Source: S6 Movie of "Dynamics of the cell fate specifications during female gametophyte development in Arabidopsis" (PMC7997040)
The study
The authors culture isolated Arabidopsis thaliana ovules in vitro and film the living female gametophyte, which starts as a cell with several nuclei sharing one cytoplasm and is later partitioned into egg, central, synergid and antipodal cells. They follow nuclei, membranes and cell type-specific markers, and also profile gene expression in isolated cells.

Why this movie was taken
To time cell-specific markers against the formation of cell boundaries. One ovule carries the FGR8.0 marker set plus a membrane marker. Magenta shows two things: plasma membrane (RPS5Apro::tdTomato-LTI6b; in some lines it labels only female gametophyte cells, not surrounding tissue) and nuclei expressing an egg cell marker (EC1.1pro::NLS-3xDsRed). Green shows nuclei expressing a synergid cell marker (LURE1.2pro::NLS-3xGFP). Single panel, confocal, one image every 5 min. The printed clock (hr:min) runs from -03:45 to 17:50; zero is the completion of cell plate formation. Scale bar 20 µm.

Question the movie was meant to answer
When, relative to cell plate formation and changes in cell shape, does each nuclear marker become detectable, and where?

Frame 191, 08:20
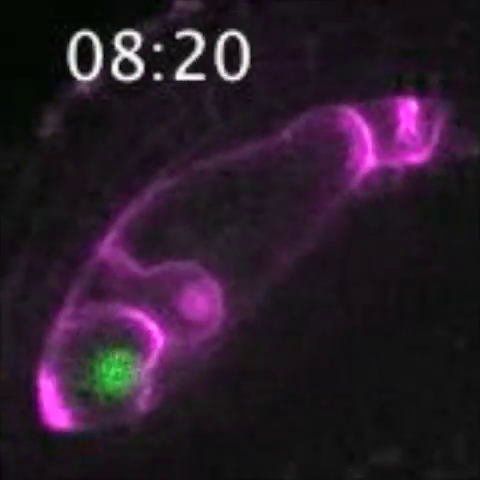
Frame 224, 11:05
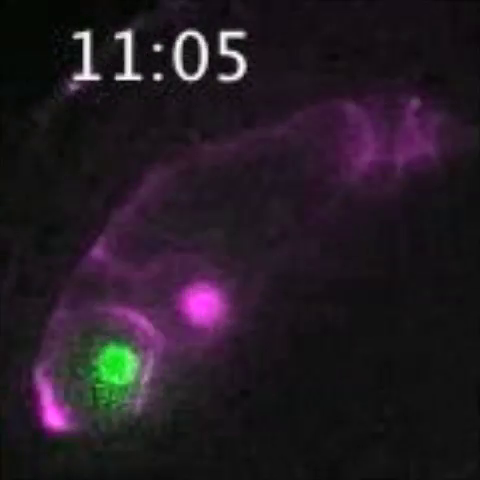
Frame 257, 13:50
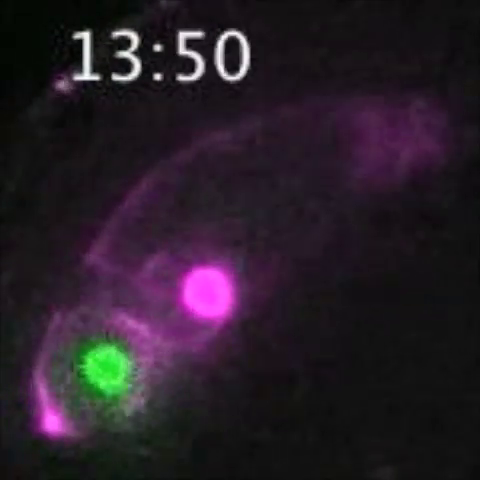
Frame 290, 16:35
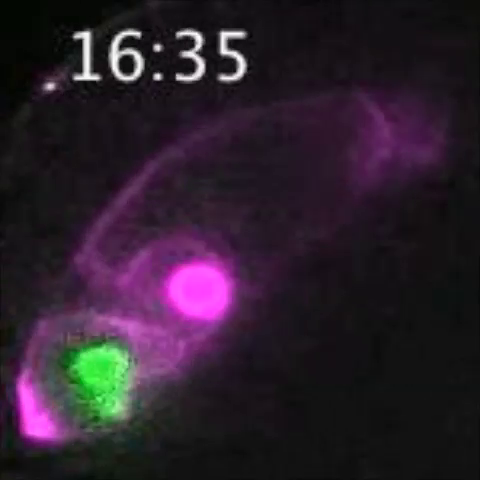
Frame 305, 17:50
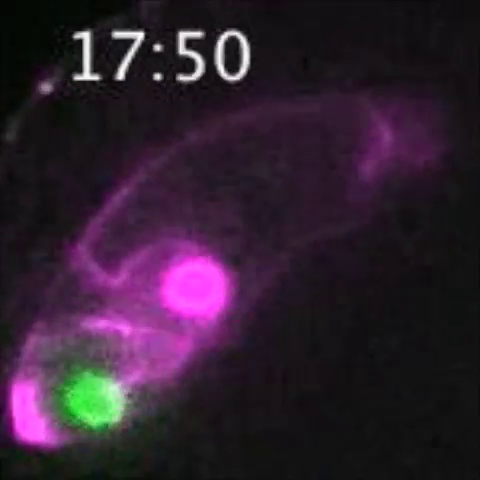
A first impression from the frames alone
Late overlap of both channels on the flank of a synergid nucleus. Seen: a pale overlap of the LURE1.2 and EC1.1/LTI6b channels is faint beside the micropylar LURE1.2 signal from about 14:45-15:55 and becomes bright on one side of it at 17:10, persisting at 17:50. It is local and brighter than nearby membrane haze. The earlier notes do not discuss it. Inference: dense membrane pressed against the nucleus is the simplest reading. A nucleus carrying both fate reporters, such as the second synergid with low EC1.1, would be important because it would show incomplete exclusion of the egg programme. The shared channel prevents a decision.

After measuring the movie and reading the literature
Pale rim probably neighbouring membrane over synergid nucleus
In one filmed ovule, the pale patch late on one side of the synergid nuclei is real in the images, but it is best explained by the egg-synergid boundary, or the egg cell beside it, overlapping the nuclei in the view, not by a nucleus switching on an egg-cell marker.

The first reader asked whether a synergid nucleus might carry both the synergid and the egg marker. The tests that would settle it, depth sections and a separate colour for EC1.1, cannot be run on this one compressed movie. What follows is the best reading of one ovule.

The rim is there. After unmixing, the egg-facing third of the green blob rises from about 30 (frames 280-290) to 64 (291-293) and 85 (294-305), while the opposite third stays near zero and GFP is constant. Bleed-through does not explain that. It is not new at the end: similar overlap appears in 47 of 114 frames between 176 and 290, often where the nucleus meets the lateral wall. From about 16:40 it is continuous, 15 of 15 frames. It faces the egg rather than the central cell and is generally no brighter than the nearby wall.

Is it nuclear? In 15 of 15 late frames more than half of the nuclear core holds almost no magenta, unlike a nuclear-localised reporter filling a single nucleus. As a control, the egg nucleus falls to 0.40-0.54 of its inside value just beyond its edge. The rim keeps at least 0.9 in 9 of 15 frames in its brightest sector, and in 15 of 15 in at least one sector. Against this, it falls in six frames, to 0.53-0.72 in three, and frame 292 is as sharp as the nuclear control. Two separable green lobes are both free of magenta in 6 of 6 frames, but all precede the rise, so a second nucleus switching on later and hidden is not excluded.

Over frames 230-305 the rim follows where the nucleus sits and the magenta outside it, not GFP; in 294-305 alone the link with outside magenta disappears. The fringe also occurs while the egg's own EC1.1 is dim or just rising, so the membrane marker can produce it. Methods describe maximum-intensity projections; that S6 is one is inference.

Elsewhere, S7 shows an overlap band where egg and synergids abut, but S2 shows no rim on its synergid nucleus (Fig 2), and no movie repeats this marker set. Fig 3C stops at 9:00; the reviewer files do not raise the overlap. The paper's true egg-marker conversion is in myb98, with whole-cell filling.

I put neighbouring membrane, possibly with egg haze, at about 85%, and weak late EC1.1 at about 7%. The cause of the change at 16:40 is untested. The finding is probably ordinary overlap in a shared channel.

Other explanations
(1) Weak EC1.1 in one synergid nucleus (about 0.07). For: shared channel; signal falls outside the edge in 6/15 brightest sectors; the second nucleus is hidden in the late frames. Against: over half of the core is near-empty in 15/15 late frames; in the 6/6 frames with separable lobes (260-270) both are below 40 (-30 to 12), but all precede the rise. (2) GFP bleed-through as main cause (about 0.01): against, one-sided, flank triples at constant GFP, r=-0.17. (3) Chroma-compression artefact alone (about 0.03): for, straight edges at 294 and 296; against, present in 15/15 late frames. (4) LTI6b on membranes inside the synergid, or early synergid degeneration (about 0.04): neither tested.

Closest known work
PMC7997040 (opened, nearest): EC1.1 and other egg markers appear in one myb98 synergid, 5/10 ovules for EC1.1; there the whole cell is positive, in separate colours and z planes; here only a rim in a shared channel, in a line not described as mutant. It also cites amp1 ovules with EC1.1 reporter in synergids. PMC6013762 (opened, review): synergids acquire egg fate in amp1, eostre, lachesis and yucca1 yucca2. PMC5853337 and PMC5599461: search openings only. Left as new: nothing beyond an unremarked rim in one movie.

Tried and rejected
My first draft said magenta continues outside the edge without a drop; counted, that holds in only 9/15 brightest sectors, so narrowed. Lobe assignment by long-axis halves is unstable in near-round late frames; replaced by lobe detection, which finds 6 frames, all before the rise. Patch fixed in space while nucleus moves: biased, because the patch is chosen inside the mask (y r=0.60, x r=0.96), and if anything it moves with the nucleus; not used. Flank against egg haze (r=0.88 undetrended, 0.45 detrended over 260-305, -0.25 over 294-305): slow shared trend, haze contribution not established.

